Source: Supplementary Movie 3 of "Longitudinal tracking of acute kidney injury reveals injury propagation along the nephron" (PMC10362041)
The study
The authors block one branch of the left renal artery in mice for 21 min, so that about half of the kidney becomes ischemic, then image the same tubules repeatedly through an abdominal window by intravital 2-photon microscopy.

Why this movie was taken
It follows a representative fully ischemic (IR) region in a living, anaesthetised CycB1-GFP reporter mouse. Images of the same region from days 0, 3, 7 and 14 after partial ischemia-reperfusion are registered and shown in turn; the day is printed top left. Colours are merged pseudocolours from two excitations (750 and 940 nm). Red: propidium iodide in nuclei of necrotic cells, and injected Alexa594-albumin in blood vessels and where tubules take it up. Green: GFP in cells in S, G2 or M phase, but also green autofluorescence. Blue: mainly tubule autofluorescence (NADH); its strength differs between tubule segments. ⊥ marks necrotic nuclei and arrowheads mark GFP; other symbols are the authors' annotations. Single field, scale bar 50 µm.

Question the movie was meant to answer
How do the tubules of an ischemic region look at each day after reperfusion, and what becomes of individual tubules?

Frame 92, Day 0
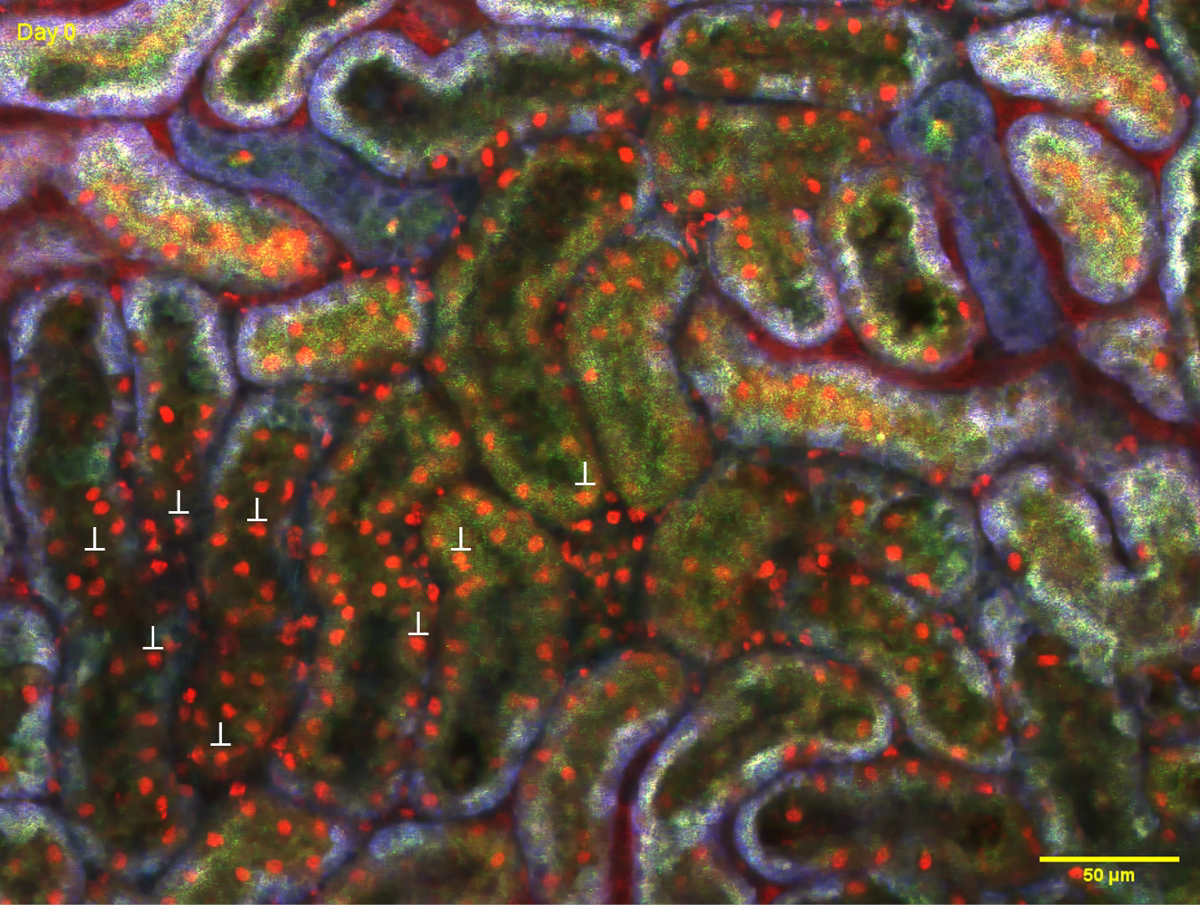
This is the superficial cortex of a living mouse kidney. It consists mostly of coiled proximal tubules, with a few distal or collecting segments and peritubular capillaries between them. Proximal cells reclaim most of the filtrate, including albumin that they endocytose, and power this with mitochondrial respiration and little glycolytic reserve, so loss of blood flow hits them hard. The experiment asks which tubules survive 21 min of ischemia, and whether survivors re-enter the cell cycle, reported by CycB1-GFP.

On day 0 the epithelium is already undergoing widespread necrosis. Propidium iodide, which enters only cells with ruptured membranes, marks nearly 300 nuclei, most densely along the central tubules, where the NADH signal has largely collapsed, consistent with metabolic failure. The edge of this collapse cuts across individual tubules: several keep an NADH-rich rim at one bend and lose it further along, so neighbouring stretches of one nephron fare differently. Tubules with intact rims still hold some necrotic nuclei, among their cells or in lumens that look filled, probably with shed cells and debris. Some necrotic nuclei appear to lie between the dead tubules, so capillary or interstitial cells may also have died. The slender segments with uniform NADH signal, probably distal or collecting, contain almost none. Albumin fills vessels around the better-preserved tubules but looks scarce between the dead ones, suggesting poor reperfusion or compression by swelling. I see no convincing GFP-positive nuclei, so proliferation is not yet evident.

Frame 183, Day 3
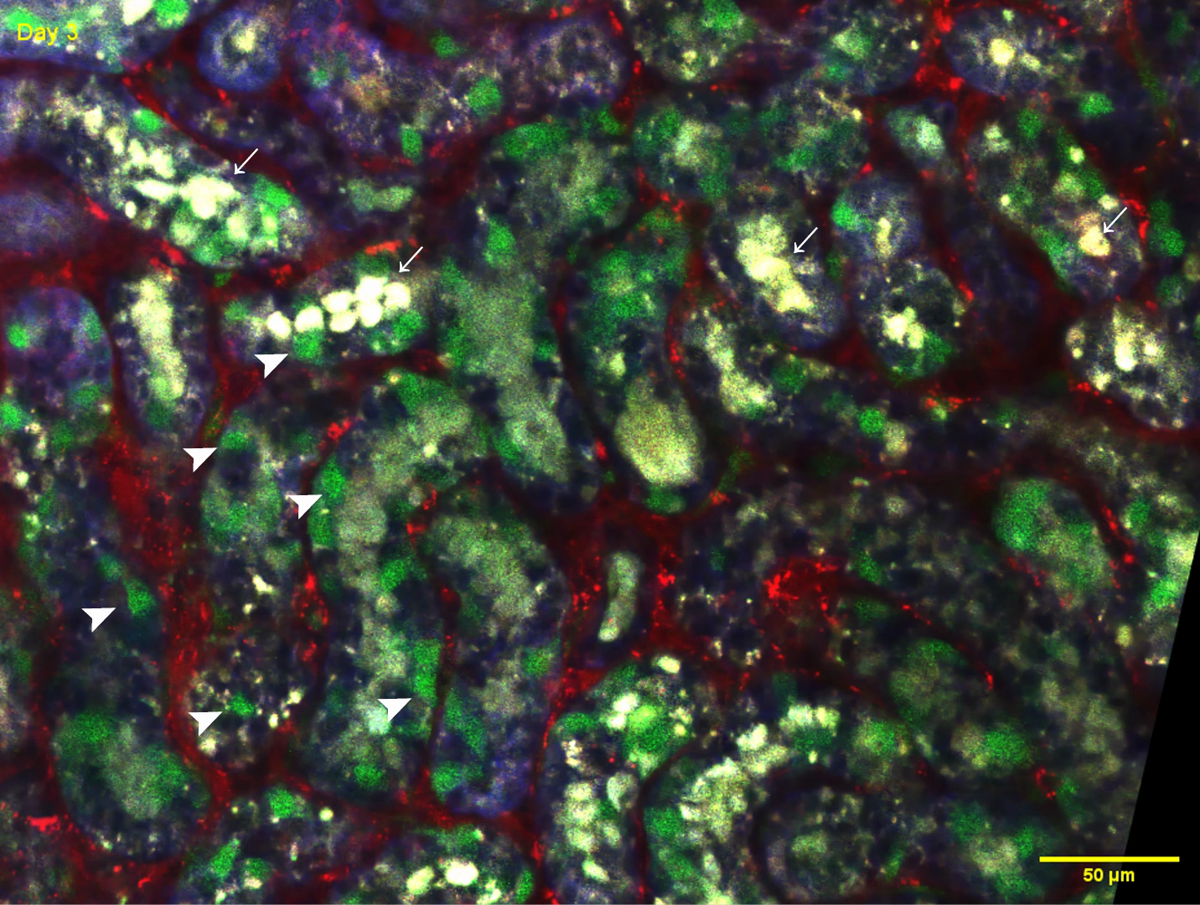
By day 3 the tubules have moved from necrosis to repair. Propidium iodide-positive nuclei have almost vanished, so dead cells have been flushed out, broken down or engulfed. Many cells lining the tubules now carry CycB1-GFP, placing them in S, G2 or M phase, including cells in the central tubules that were packed with necrotic nuclei on day 0. Some epithelial cells there must have survived; studies elsewhere show that survivors dedifferentiate and divide, though no division is visible here.

The tubules keep roughly their old courses, suggesting that their basement membranes still guide regrowth. The sharp NADH contrast of day 0 has levelled out: the central walls have regained some signal, while the bright rims around them have dimmed. Delayed injury or dedifferentiation with fewer mitochondria could explain the loss, but a spared slender segment dims too, so part may come from imaging.

Many lumens hold strongly autofluorescent clumps, probably casts of shed cells and protein that could obstruct flow. About three quarters of this cast area lies in or beside stretches that kept NADH signal on day 0, whereas the formerly dead central tubules mostly hold paler material. Casts may thus lodge away from the worst necrosis, or form as preserved stretches shed cells later.

Albumin now fills widened spaces between the formerly dead tubules on the left, consistent with restored perfusion, possibly with leakage. Its bright puncta may be phagocytes.

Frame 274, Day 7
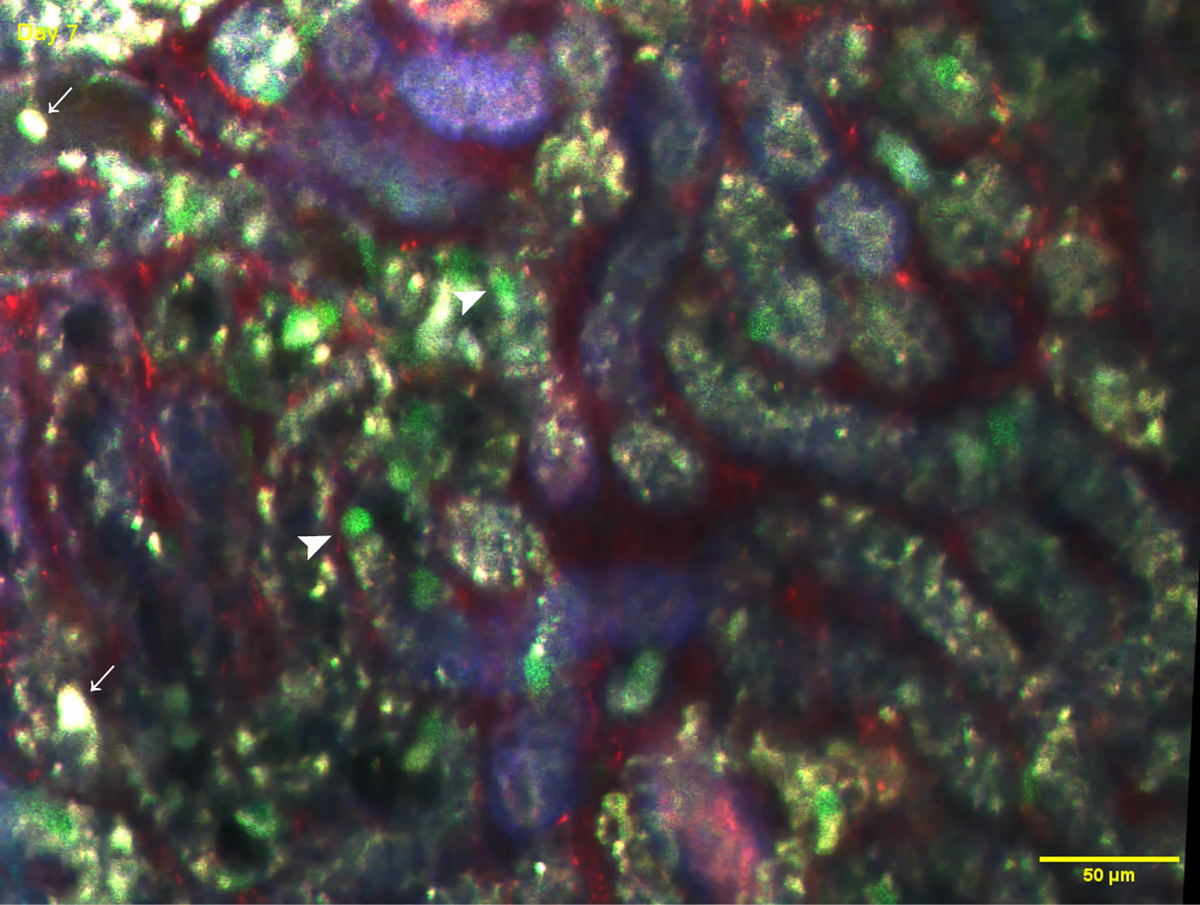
Between days 3 and 7 the wave of cell-cycle entry subsides, but the tubules do not regain their normal structure. CycB1-GFP covers only about a quarter of its day 3 area, so most cells have probably left S/G2/M or been lost. The area of strongly autofluorescent casts has roughly halved, presumably by washout or breakdown; most of those left crowd the tubules at the upper left corner.

The tubules persist but are changing. Toward the right, a long tubule and the rounded profiles beside it lie where they did on day 3; their large casts have gone, and their cells now hold autofluorescent granules, perhaps lysosomes loaded with undigested material. On the left, where GFP-positive cells were common on day 3, outlines are harder to follow. Some walls appear as thin, granule-studded lines around dark cores, suggesting thinned epithelium and early atrophy rather than disappearance, although haze and a possible shift in depth limit this reading. Day 3 proliferation therefore did not guarantee recovery.

A few segments have strong, uniform NADH signal. One is the slender segment spared on day 0. Beside it, where a curved proximal tubule kept an NADH-rich rim on day 0, a narrower profile of about 30-35 µm, down from about 50 µm, may be partly preserved proximal epithelium. Another profile contains albumin signal, possibly from renewed uptake or filtered protein.

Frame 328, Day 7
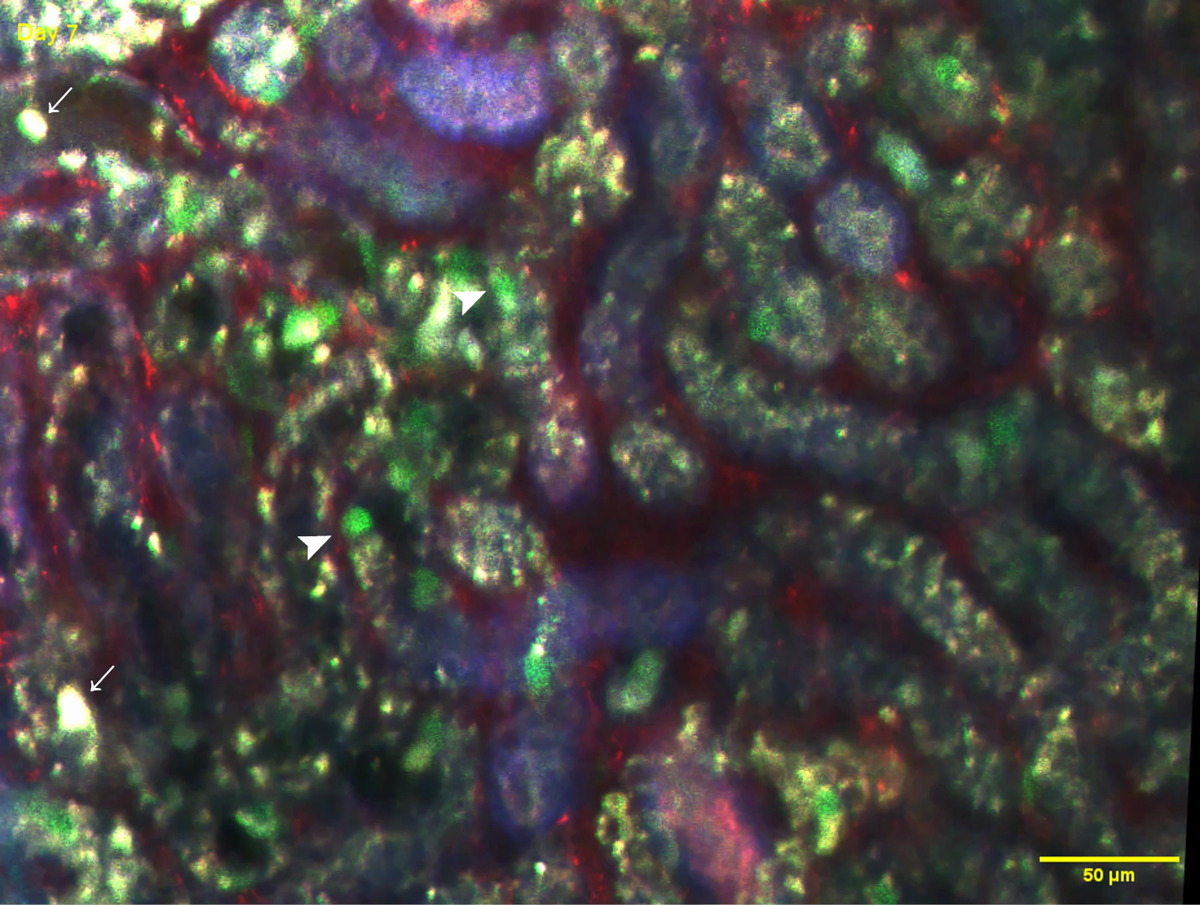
The kidney shows no change over this interval, because the same day 7 recording is still being displayed; the identical picture says nothing about whether cells are stable, cycling or dying from one moment to the next.

The remaining CycB1-GFP cells lie mainly among the thin-walled, granular tubules on the left, including a compact, rounded one at the lower arrowhead, while the more clearly outlined tubules contain only a few. Late cell-cycle activity therefore persists mostly where the epithelium looks most altered. These may be epithelial cells still attempting repair, or cells held in G2/M, a state linked to fibrosis in other injury models (PMC10212923). Where tubule walls are hard to follow, some could instead be proliferating interstitial or immune cells, since the reporter marks cell-cycle phase rather than cell type. A single time point cannot separate these possibilities.

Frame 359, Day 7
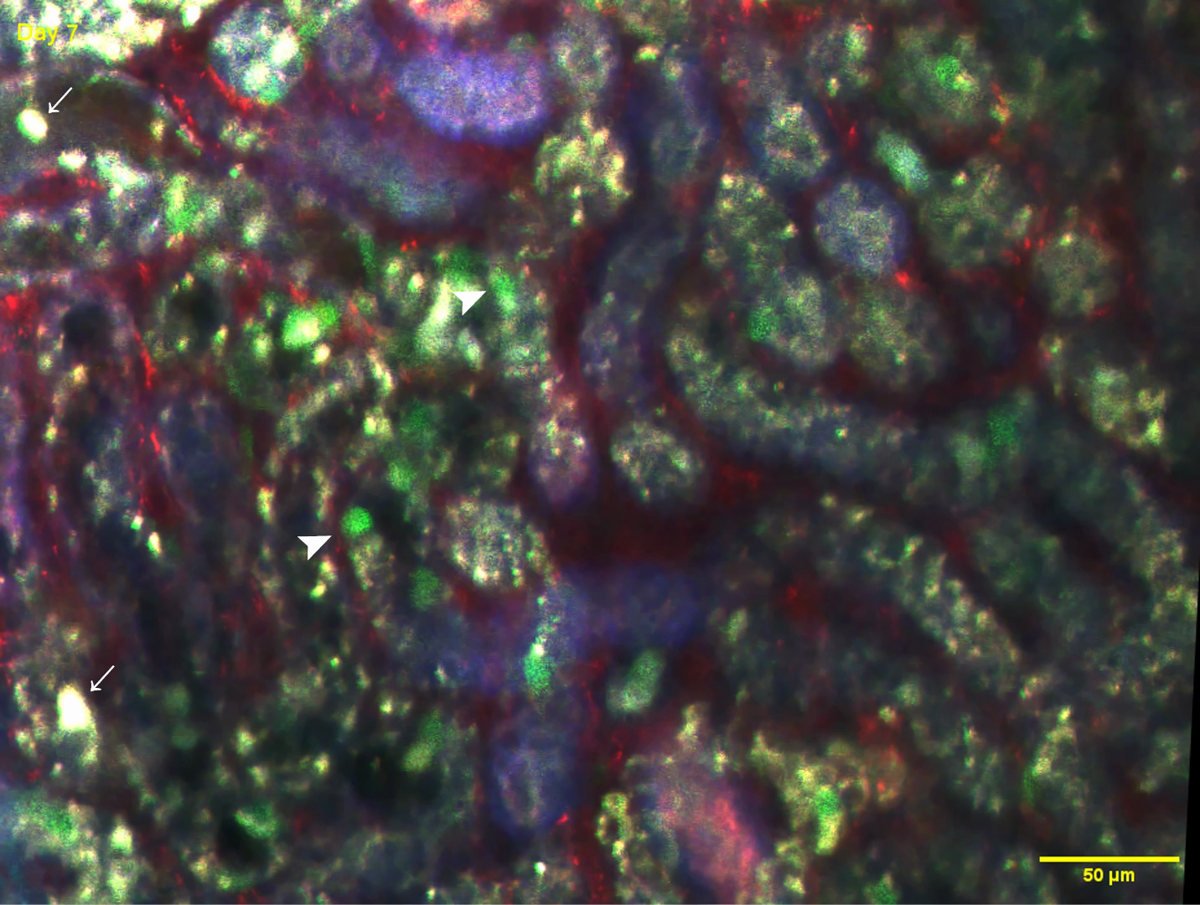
The kidney again shows no biological change, because the same day 7 recording is still displayed. The CycB1-GFP cells, persisting casts and granular tissue are identical, so nothing can be concluded about their behaviour over minutes or hours.

The held image does add one point about how the tubules on the left may be shrinking. The granular tissue contains no clear propidium iodide-positive nuclei like those of day 0; its albumin-channel signal instead forms thin, elongated streaks between tubule walls, more like narrow capillaries or leaked albumin in the interstitium. The thinning there is therefore probably not a second wave of mass necrosis. Gradual atrophy, with cells shed, cleared or shrinking after the initial injury, fits better, although cells that died and were removed between days 3 and 7 would leave no trace here.

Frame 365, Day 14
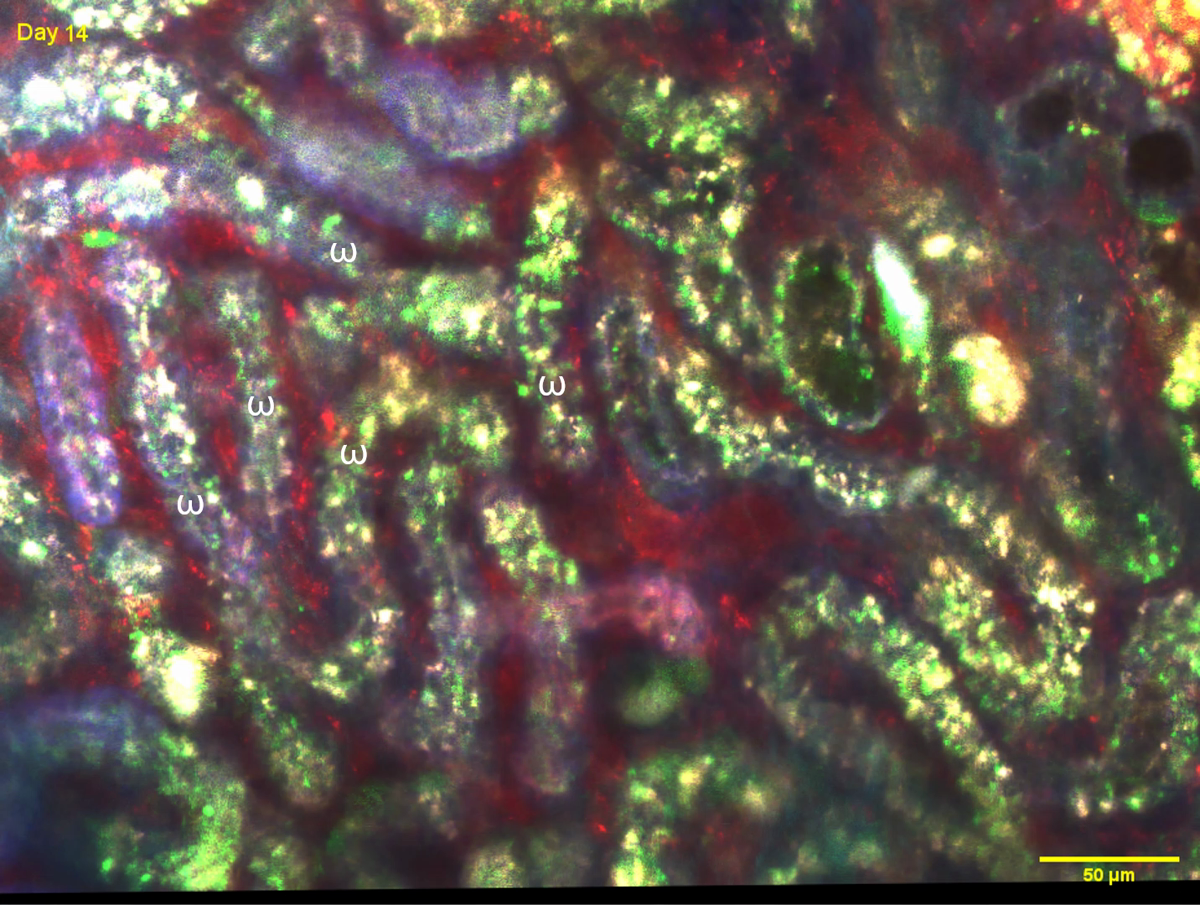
By day 14 this region has settled into tubular atrophy rather than recovery. Many tubules are slender cords, mostly about 15-25 µm across with little visible lumen, and dense autofluorescent granules fill their cells, probably lysosomes or lipofuscin holding undigested material. The long tubule on the right, about 32-35 µm wide with an NADH-rich rim on day 0, is traceable through every day and is now such a cord. On the left, the arch that carried GFP-positive cells on day 3 has limbs about 18 µm wide instead of about 40 µm. Cell-cycle entry therefore did not rebuild it.

Two neighbours differ. The slender segment spared on day 0 is still about 25 µm wide with uniform NADH signal, and the curved tubule beside it has narrowed but keeps NADH signal with few granules, so proximal loss may not be total.

Albumin occupies broad spaces between the cords, so plasma still reaches the area, perhaps through dilated or leaky capillaries. Shrinkage and possibly fibrosis could widen these gaps, but matrix is unlabelled. One profile on the right has thin epithelium around a wide dark lumen. At about 35 µm it is no wider than the tubule in that place on day 0, so its wall has thinned rather than the tubule ballooned. Other dark, rounded profiles lie nearby, and large compact casts now stand out there, making obstruction plausible. Clear CycB1-GFP nuclei are scarce, though granules could hide some, and necrotic nuclei are not evident.

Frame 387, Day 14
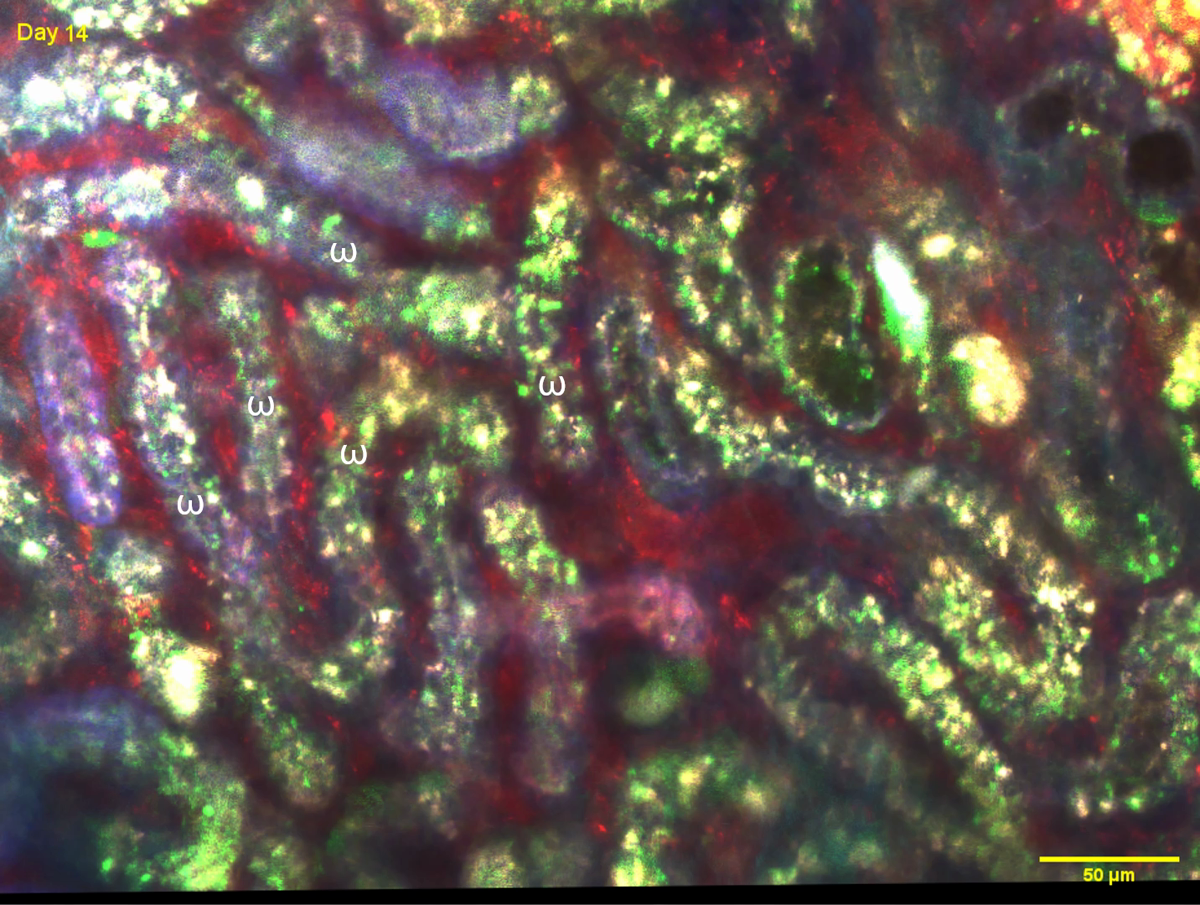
The kidney shows no change over this interval because the same day 14 recording is still displayed, so it says nothing about whether atrophy is progressing or has stopped.

The held image does hint at what the shrunken tubules can still do. Albumin fills the spaces around them, but the granular cords show little distinct albumin signal. They may have stopped endocytosing it, either because their cells lost the proximal uptake machinery or because little filtrate reaches them, although granule autofluorescence could mask some uptake. Two profiles differ. A short segment near the centre carries albumin signal diffusely, in or over its cells; on day 7 the same place held a segment with mainly NADH signal, so albumin has since reached it by uptake, filtrate or leakage, unless a vessel overlaps. At the upper right corner, a tubule is filled with strong albumin-channel signal and autofluorescent clumps, perhaps protein-rich cast material.

Just below the central segment, a rounded autofluorescent body lies in a dark space. A body of similar size and shape lay beside the same segment on day 7, so it is probably a cast retained for a week. If so, local obstruction could help explain why some nephrons lack flow two weeks after injury, though flow itself is not measured.

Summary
Proximal tubules depend on oxygen to power reabsorption, so 21 min of ischemia hits them hardest. On day 0 propidium iodide marked nearly 300 necrotic nuclei, densest in central tubules where NADH signal had collapsed; the edge of this collapse crossed individual tubules, while slender, probably distal or collecting segments were largely spared. By day 3 necrotic nuclei had almost gone and many tubule cells carried CycB1-GFP, showing that survivors had entered S, G2 or M phase, while autofluorescent casts filled many lumens. By day 7 the GFP area had fallen to about a quarter and the cast area to about half, and tubules had become granular, with thin walls on the left. By day 14 many tubules were thin, granule-filled cords, roughly half to two thirds of their earlier width, separated by broad albumin-containing spaces. Repair therefore cleared dead cells and started the cell cycle, but most tubules did not regain NADH-rich proximal epithelium. Why is not visible; obstruction, lasting dedifferentiation and poor capillary supply are candidates. In another mouse study, adaptive proximal repair went with oxidative phosphorylation (PMC9276703).

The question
The movie answers this well for the region and for a few tubules. The sequence is necrosis on day 0, clearance, casts and cell-cycle entry on day 3, waning GFP with granular epithelium on day 7, and atrophy on day 14. A long tubule on the right can be followed throughout: an NADH-rich rim and filled lumen on day 0 become a granular cord by day 14. The arch on the left goes from necrotic nuclei to GFP-positive cells to limbs about 18 µm wide, less certainly matched on day 7. One tubule ends with thin epithelium around a wide lumen without being wider overall. A curved proximal tubule at upper left narrows but appears to keep NADH signal, the nearest thing to preservation; I see no convincing full recovery. The study's Mid-region movie shows the contrast: there, tubules with necrotic nuclei regained clear NADH-rich rims by day 7. One field cannot show how common each fate is, or whether atrophy is final.

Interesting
First, tubules with NADH-rich rims on day 0 could still atrophy, so early NADH signal may not predict survival. Supplementary Movie 1 agrees: a mostly rimmed tubule beside a small necrotic cluster fills with casts, then shows GFP, and is granular and atrophic by day 7. Here most day 3 cast area also lay in or beside NADH-rich stretches. Spread along the nephron, obstruction or delayed injury could explain this. Confidence is moderate to high for the pattern, low for the cause. Imaging every few hours with a mitochondrial potential dye and a filtered tracer would test it.

Second, the slender segment at upper left stays in place, about 25 µm wide, through day 14 while tubules around it shrink. Distal or collecting segments may outlast the proximal tubules of their own or neighbouring nephrons. Confidence is high for persistence, moderate for identity; segment-specific reporters or post-imaging staining would confirm it.

Third, autofluorescent granules become dense in cords by day 14, when clear GFP nuclei are scarce. They could be lysosomes or lipofuscin in stalled, possibly senescent cells. Confidence is high for the granules, low for their meaning; LAMP1, p21 and spectral imaging could test it.

